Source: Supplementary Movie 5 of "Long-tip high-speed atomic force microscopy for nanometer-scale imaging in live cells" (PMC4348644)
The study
The authors attach a very long (about 3 µm), thin carbon tip to the cantilever of a high-speed atomic force microscope, and test whether it can film the surface of living mammalian cells under physiological conditions, with and without drugs or ligands.

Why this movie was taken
It films the plasma membrane in an area near the nucleus of a living COS-7 cell. Left panel: control, before drug. Right panel: after adding dynasore (80 µg/mL), an inhibitor of dynamin. The images are surface topography in tapping mode, not fluorescence; the dark-to-bright orange colour represents height (brighter is presumably higher; no height scale is printed). mEGFP transfection served only to locate the cell and is not shown. The clock in both panels runs from 0 to 630 s, about 6 s per frame; whether each starts at a fixed delay after treatment is not stated. Scale bar 1 µm; each panel is about 6 µm wide.

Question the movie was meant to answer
What changes, if any, occur in the surface membrane near the nucleus over several minutes, and do they differ between control and dynasore?

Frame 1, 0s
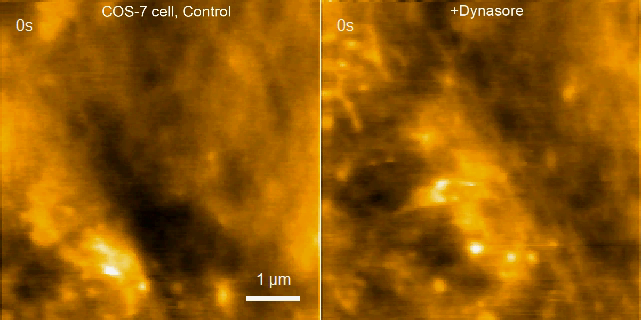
The dorsal plasma membrane of a COS-7 cell lies draped over its actin cortex and, near the nucleus, over crowded organelles. The tip traces the height of this whole soft stack, so a bump may be a membrane protrusion or something pressing up from below. The membrane constantly exchanges area with the interior: exocytosis adds vesicles, while endocytosis bends patches inward, and in clathrin-mediated uptake dynamin uses GTP to constrict and cut the neck. Dynasore blocks that GTPase, so in other cells coated pits stall before scission. It also disturbs actin and cholesterol, so any difference here need not come from endocytosis alone.

At the start, the control membrane rolls gently, with broad high flanks bordering a deep trough and a raised, lumpy patch beside it. The dynasore-treated surface already has finer relief: knobs a few hundred nanometres wide, short rod-like ridges that could be microvilli or filament-supported folds, and a tall ridge next to hollows about a micron across. Those hollows are far wider than a clathrin-coated pit (roughly 100–200 nm), so they are probably dips between underlying structures or larger invaginations. One frame cannot separate a drug effect from local variation; how long these features persist will be more telling.

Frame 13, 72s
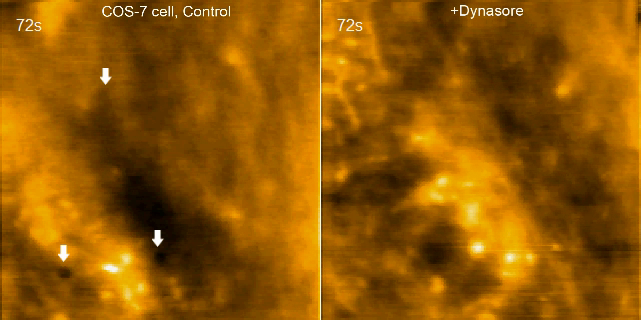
The control membrane is opening small local pits while its broader relief also shifts. One pit is marked beside the raised patch at 60 s, and by 72 s it is a distinct round depression roughly 200 nm wide, with a second at the trough's edge. A third marked site, farther up, is too faint for me to confirm. Their size and appearance within tens of seconds fit endocytic pits, in which coat proteins such as clathrin bend the membrane inward, but a fusing vesicle or a gap in the cortex could look similar without a molecular label.

The trough has meanwhile become partly shallower, the raised patch has broken into separate knobs, and a knob near it has sunk away, probably as cortex or organelles shifted underneath.

The dynasore-treated membrane keeps its main knobs and rod-like ridges in place, suggesting stable support from below. One hollow becomes shallower and another more sharply defined, so this surface is not frozen. No comparable new small pit is clear here, but 72 s is too short to attribute that to dynamin inhibition.

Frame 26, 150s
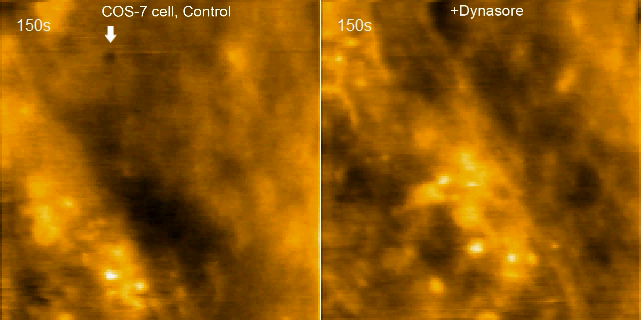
The control membrane opens and closes pits within tens of seconds, and some closures end in a swelling. The pit beside the raised patch is gone by 78 s, then one reopens at nearly the same spot at 108-114 s, so that place may keep its coat machinery. On the trough's far flank a pit roughly 200 nm wide is clear from about 102 to 132 s; by 138 s a low bulge stands in its place. At the trough's lower end, a pit marked from 120 to 144 s gives way to a slight rise at 150 s. In COS-7 cells with labelled clathrin and actin, local actin polymerisation commonly swells the membrane over a closing coated pit (PMC5953504). The sequence here fits such capping, although neither protein is seen. A new pit about 170 nm wide opens on the smoother membrane above the trough by 138 s and remains at 150 s.

The dynasore-treated membrane remodels more slowly and broadly. Its brightest knobs hold position, new knobs rise on the ridge, and the hollow beside it becomes shallower. Across the ridge a hollow about half a micron wide sharpens, too large for a single coated pit. I see no clear pit cycling or capping bulge here, which fits reduced endocytosis, but faint pits could be hidden in this rougher surface.

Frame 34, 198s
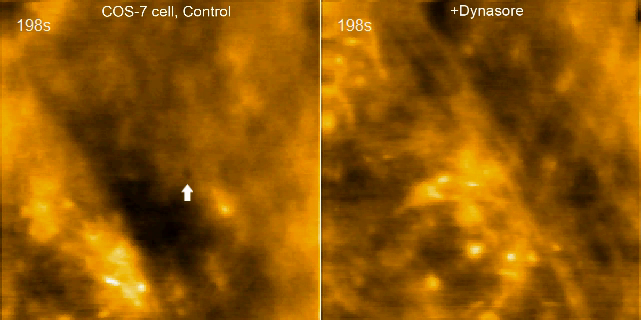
The control membrane closes its clearest pit by swelling over it. The pit above the trough stays open to 168 s; by 174 s a bulge roughly 200-280 nm wide occupies the same spot and is still there at 198 s. A pit replaced by a swelling within one 6 s frame fits actin-driven capping better than passive flattening, although scission itself cannot be seen. Beyond the raised patch, a depression roughly 200-250 nm wide deepens between 156 and 168 s, then disappears by 174 s without a bulge, so pits do not all close alike. Another pit appears beside the patch at 174-180 s, and a fainter one on the trough's far rim at 192-198 s.

On the trough's far flank, a knob that had sunk by about 150 s rises again by 168 s and stays high, probably lifted by cortex or an organelle.

The dynasore-treated membrane keeps its arched ridge and tall knobs, while fine parallel ridges, possibly actin bundles under the membrane, show more clearly. The half-micron hollow across the ridge persists, so it behaves like slow cortical relief. Small pit turnover is still not evident here.

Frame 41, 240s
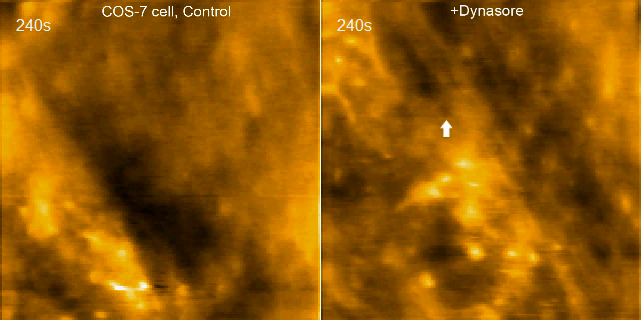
The control membrane reuses recent uptake sites around the raised patch. The rim pit is lost by 204 s. Beside the patch, a pit opens at 210-216 s almost exactly where one was open at 174-180 s. Beyond the patch, a depression roughly 200-250 nm wide is marked from 216 through 234 s within about 100 nm of the one lost by 174 s, and is itself lost by 240 s. Neither earlier closure left a clear bulge. In other COS-7 cells pits also reopen within about 100 nm after 10-70 s, and those closed by a cap tend not to reopen (PMC5953504), so these may be fresh coats on a retained site or the same pit widening again. A third pit, on the trough side of the patch, is open at 222-234 s. The dark streak beside the tallest knob is probably the tip losing tracking, not a pit. The knob on the trough's far flank sinks away by about 228 s, so it was a transient bulge.

The dynasore-treated membrane now has a marked site above the arched ridge from 216 s through 240 s. It is faint, but if it is a pit, small invaginations still form here. A stalled neck could hold it open, though 24 s is still within the control range. Nearby, the ridge gains a knob and the hollow below it deepens, so the cortex is still remodelling.

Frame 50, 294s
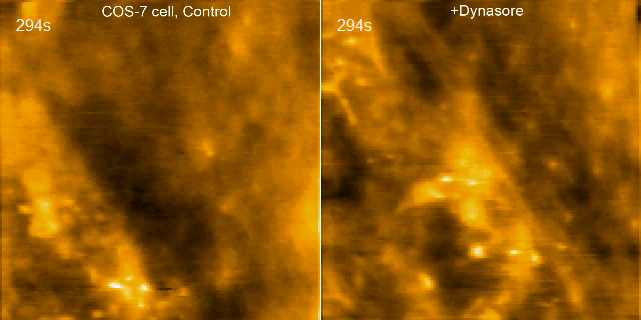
The dynasore-treated membrane now offers its first hint of delayed closure. The site above the arched ridge, marked since 216 s, deepens gradually into a small dark pit by 258-276 s and is lost by 282 s, so it lasted about a minute, longer than any control pit followed so far. It flattens without an evident bulge. Dynamin 2 knockdown in COS-7 cells likewise lengthens pit lifetimes and makes capping rarer (PMC5953504), so inhibited dynamin would explain both features. It is a single pit, however, and untreated clathrin pits in those cells can last as long. The ridge's tall knobs mostly persist while one fades.

The control membrane keeps cycling quickly. Above the trough, a pit about 170 nm wide is marked from 246 to 258 s, within about 150 nm of the one that closed by 174 s, so this patch is used again. By 264 s a bulge roughly 200 nm wide replaces it and is still visible at 294 s, another closure that fits capping. A site beside the raised patch, marked at 276 s, again lies where earlier pits opened. Meanwhile a knob grows beyond the trough, distinct by 258-276 s and persisting, as the trough shallows and part of the patch breaks into finer bumps, probably through cortical or organelle movement.

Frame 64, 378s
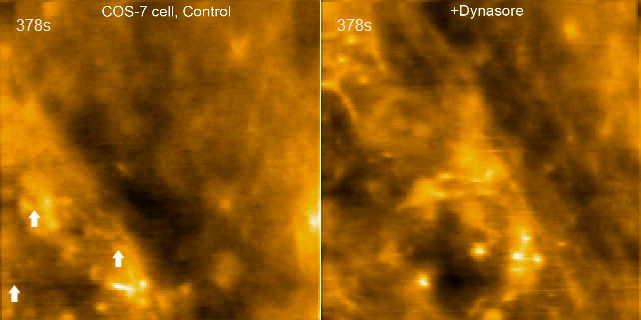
The control membrane now carries several pits at once, so invaginations start independently at scattered sites. A pit well beyond the trough, already dark at about 294 s, shrinks through 330-336 s; by 342 s a narrow raised fold has spread across its place and persists. A one-sided swelling moving over the opening is how actin caps coated pits in other COS-7 cells (PMC5953504), so this is probably another capped closure. On the trough's far flank, two pits marked from 324 and 330 s are last marked at 348 s. The patch above the trough forms its third pit at nearly the same spot, marked from 336 to 360 s, and it closes without a clear bulge. By 378 s the marked sites lie around the raised patch, one of them since 366 s.

The dynasore-treated membrane forms a second small pit, marked from 312 to 360 s. It deepens throughout, then is lost by 366 s without a distinct bulge. Its lifetime of nearly a minute matches the first treated pit and exceeds most control pits so far, which strengthens the hint of delayed closure, though two pits are few.

The control knob beyond the trough fades by about 348 s while others rise nearby. In the treated cell, the arched ridge loses height, the hollow below widens and deepens, and knobs rise on its rim, probably through slow cortical or organelle rearrangement.

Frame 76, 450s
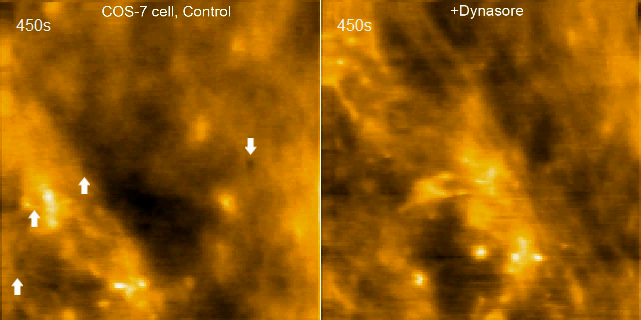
The control membrane now holds some invaginations open longer, which narrows the contrast with dynasore. A small depression in the raised patch is marked from 366 s through 450 s, at least 84 s, well beyond earlier control pits; it is faint for much of that time, and successive pits at one spot could look the same. The pit on the patch-side flank of the trough is gone by 414 s, after about 40 s. Beyond the trough, a new site marked from 414 s becomes a clear dark pit, roughly 130-170 nm wide, by 438-450 s, as expected if a coat gradually deepens the membrane. Two more sites, beyond the patch and on the trough's flank, are marked from 444 and 450 s. Knobs rise and fade independently around the trough, while the raised patch grows taller, probably pushed up by cortex or organelles.

The dynasore-treated membrane has no marked or clear small pit. Most of its tall knobs hold position, while a depression beside the ridge deepens and the hollow below becomes shallower, so slow remodelling continues. Sparse pits now seem the stronger difference, though rough relief could still hide some.

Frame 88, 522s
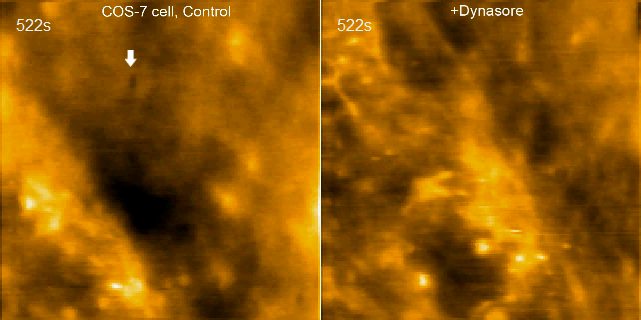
The control membrane closes one pit and then bulges at the same spot, the tallest such swelling yet. The pit beyond the trough is still open at 468 s and nearly gone by 474 s. A small knob appears there by 486 s and grows to roughly 250-300 nm by 522 s. Growth over more than half a minute is slow beside the 23 s average for capping in other COS-7 cells (PMC5953504), so local actin may have started it while an organelle or wider cortical change enlarged it.

Turnover continues elsewhere. The faint patch site open since 366 s is last marked at 474 s. Sites beyond the patch and on the trough's flank end at about 492 and 498 s, after roughly 50 s each. A pit at the trough's lower end is clear at 486-504 s and lost by 516 s, while one above the trough sharpens from 498 to 522 s. The trough itself broadens, probably as the support beneath it shifts.

The dynasore-treated membrane shows no clear small pit. Its tall knobs hold position while the arched ridge softens, so slow remodelling continues without visible pit cycling, consistent with fewer invaginations or with pits hidden in the rough relief.

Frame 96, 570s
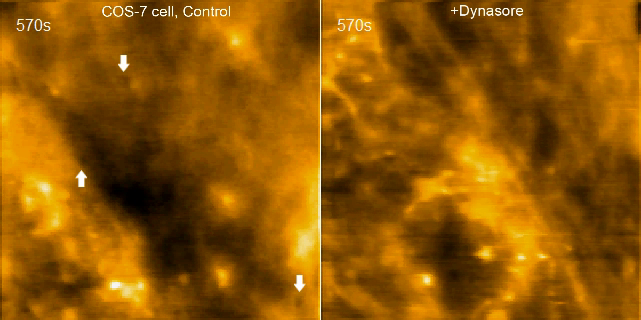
The control membrane closes another pit under a swelling. The pit above the trough is lost by 528 s, when a knob first shows at its site; the knob is about 200 nm wide at 546 s, stays bright to 558 s and weakens by 570 s. The same order has now appeared at several separate sites, so a swelling seems to be a regular part of many closures rather than a chance rise. Local actin is the likeliest cause, although actin is unseen and scission unproven. A faint new site is marked beside the knob at 570 s, so this patch may be reused for uptake.

Other invaginations run on their own schedules. One far beyond the trough, visible from about 528 s, persists at 570 s. One at the trough's edge is marked from 546 to 558 s before the flank spreads inward over it, and a clearer one farther along that flank is open at 552-570 s. A nearby knob sharpens by 540 s and persists, and the tall far flank rises, probably through cortical or organelle movement.

The dynasore-treated membrane keeps its tall knobs and hollow, while long strands beside the ridge, possibly actin bundles, become clearer. It still shows no clear pit or post-pit bulge, consistent with suppressed uptake or altered actin.

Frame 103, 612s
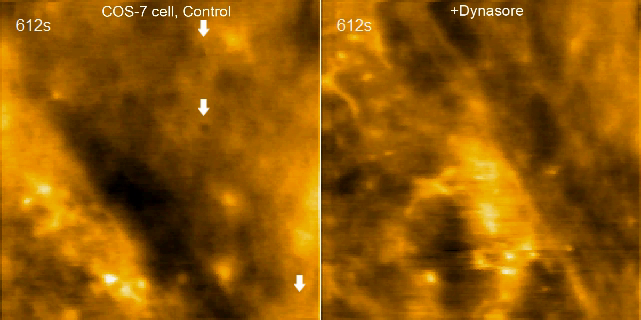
The control membrane starts new invaginations while older ones close, so uptake sites still turn over independently after ten minutes. The faint site above the trough is last marked at 588 s. On the smoother membrane beyond it, two sites about 1.5 µm apart are marked from 582 and 588 s; both are small dark pits, roughly 150-200 nm wide, at 600-606 s, and by 612 s the upper one is nearly gone. The pit far beyond the trough stays open to 606 s and is lost by 612 s. It lasted about 80 s, again showing that long-lived pits need no dynasore. The trough narrows and extends at its lower end as the tall flank beyond it sinks, probably through cortical movement.

The dynasore-treated membrane lifts the inner part of its arched ridge, and a rim knob spreads into a lobed, ring-like rise by 612 s, probably through actin or organelle rearrangement. A dip roughly 200 nm wide shows on the ridge's outer side at 582-606 s, then weakens. It is unmarked and could be a gap between rising supports, but it cautions against saying that pits are absent here.

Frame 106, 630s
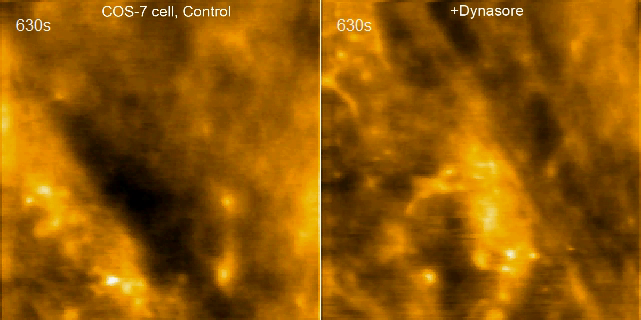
The control membrane closes its last marked invaginations, and low swellings again take their places. The pit far beyond the trough gives way to a bulge by 618 s, and the upper site on the smoother membrane rises modestly at the same time. The remaining pit is faint at 618 s and lost by 624 s, after about 36 s; a rise roughly 200 nm wide stands there at 624-630 s, as strong as some earlier post-pit bulges. These closures fit actin capping, although the record stops too soon to show how long the swellings last. Meanwhile, the lower of two knobs beside the trough grows and stretches toward its neighbour, joining it by a faint ridge by 630 s. Cortical actin or an elongated organelle pressing upward probably links them.

The dynasore-treated membrane keeps its knobs and arched ridge, with no clear pit. The ring-like rise becomes a compact lobe; tracking streaks at 612-618 s may have exaggerated its shape. Overall, the control shows more frequent pit turnover and repeated post-pit swelling, consistent with dynamin-dependent uptake. Two long-lived pits in one treated recording, over rougher relief, cannot establish stalled scission.

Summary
The plasma membrane of a COS-7 cell rests on actin cortex and organelles while endocytosis draws small patches inward; dynamin normally cuts the necks of many such pits. The control membrane opened and closed pits roughly 130-260 nm wide throughout. Its 35 marked episodes lasted 6-114 s, with a median of 30 s. Many closures ended in a swelling at the same spot, clearly at 138, 174, 264, 342, 486, 528 and 618 s, as expected if cortical actin pushes membrane over the closing pit. Several places formed pits repeatedly. The trough and raised patch persisted but changed shape, probably as cortex or organelles moved beneath.

The dynasore-treated membrane showed two marked pits, at 216-276 and 312-360 s. Both deepened slowly, lasted about a minute and vanished without an evident bulge. An ambiguous dip appeared at 582-606 s. The surface was not frozen: its arched ridge weakened and partly rebuilt, the hollow below widened by 378 s, and several tall knobs held position for minutes.

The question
The movie answers this partly. Both membranes change over minutes, and they differ: the control repeatedly opens, closes and often caps small pits (102-138, 138-174, 414-486 and 588-624 s), whereas the treated membrane mainly remodels its broader relief (compare 0, 378 and 630 s). Counted without the marks, brief dips were also about two to three times commoner in the control, though such counts include some noise. Both treated pits outlasted most control pits; only five of 35 control marks lasted 54 s or more. In COS-7 cells, dynamin 2 knockdown lengthened pit lifetimes and reduced capping without lowering the rate of pit formation (PMC5953504). The long treated pits fit dynamin loss, but the shortage of pits may need another cause, such as dynasore's dynamin-independent effects on cholesterol or actin (PMC4396812). Stalled scission is not established: there are only two treated pits, the treated surface is rougher and could hide others, the two recordings do not overlay feature for feature, and height identifies neither clathrin nor scission. In the study's washout movie, pits are again marked at many places, which suggests that the effect is at least partly reversible.

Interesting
First, the control membrane bulged where many pits had closed (174, 264, 342, 486, 528 and 618 s among them), whereas neither treated pit clearly did. I am fairly confident of the sequence and moderately confident that actin capping explains it, since labelled COS-7 cells show the same behaviour (PMC5953504). Simultaneous imaging of clathrin and F-actin, with dynasore or an Arp2/3 inhibitor, would test whether capping is lost.

Second, control pits returned to the same places within about 150 nm: above the trough (138-168, 246-258 and 336-360 s), beside the patch (174-180 and 210-216 s) and beyond it (156-168 and 216-234 s). Returns were far commoner than expected from local scatter. Retained coat proteins could make hot spots; labelled clathrin would separate new coats from one pit reopening.

Third, the dynasore-treated membrane kept a few tall knobs in place for minutes while nearby hollows changed, and long strands stood out by 570 s. Actin-supported protrusions are possible, and dynasore may have altered them independently of dynamin. Their persistence is fairly clear, their identity unknown. F-actin labelling, and dynasore in dynamin-knockout cells, would separate these explanations.

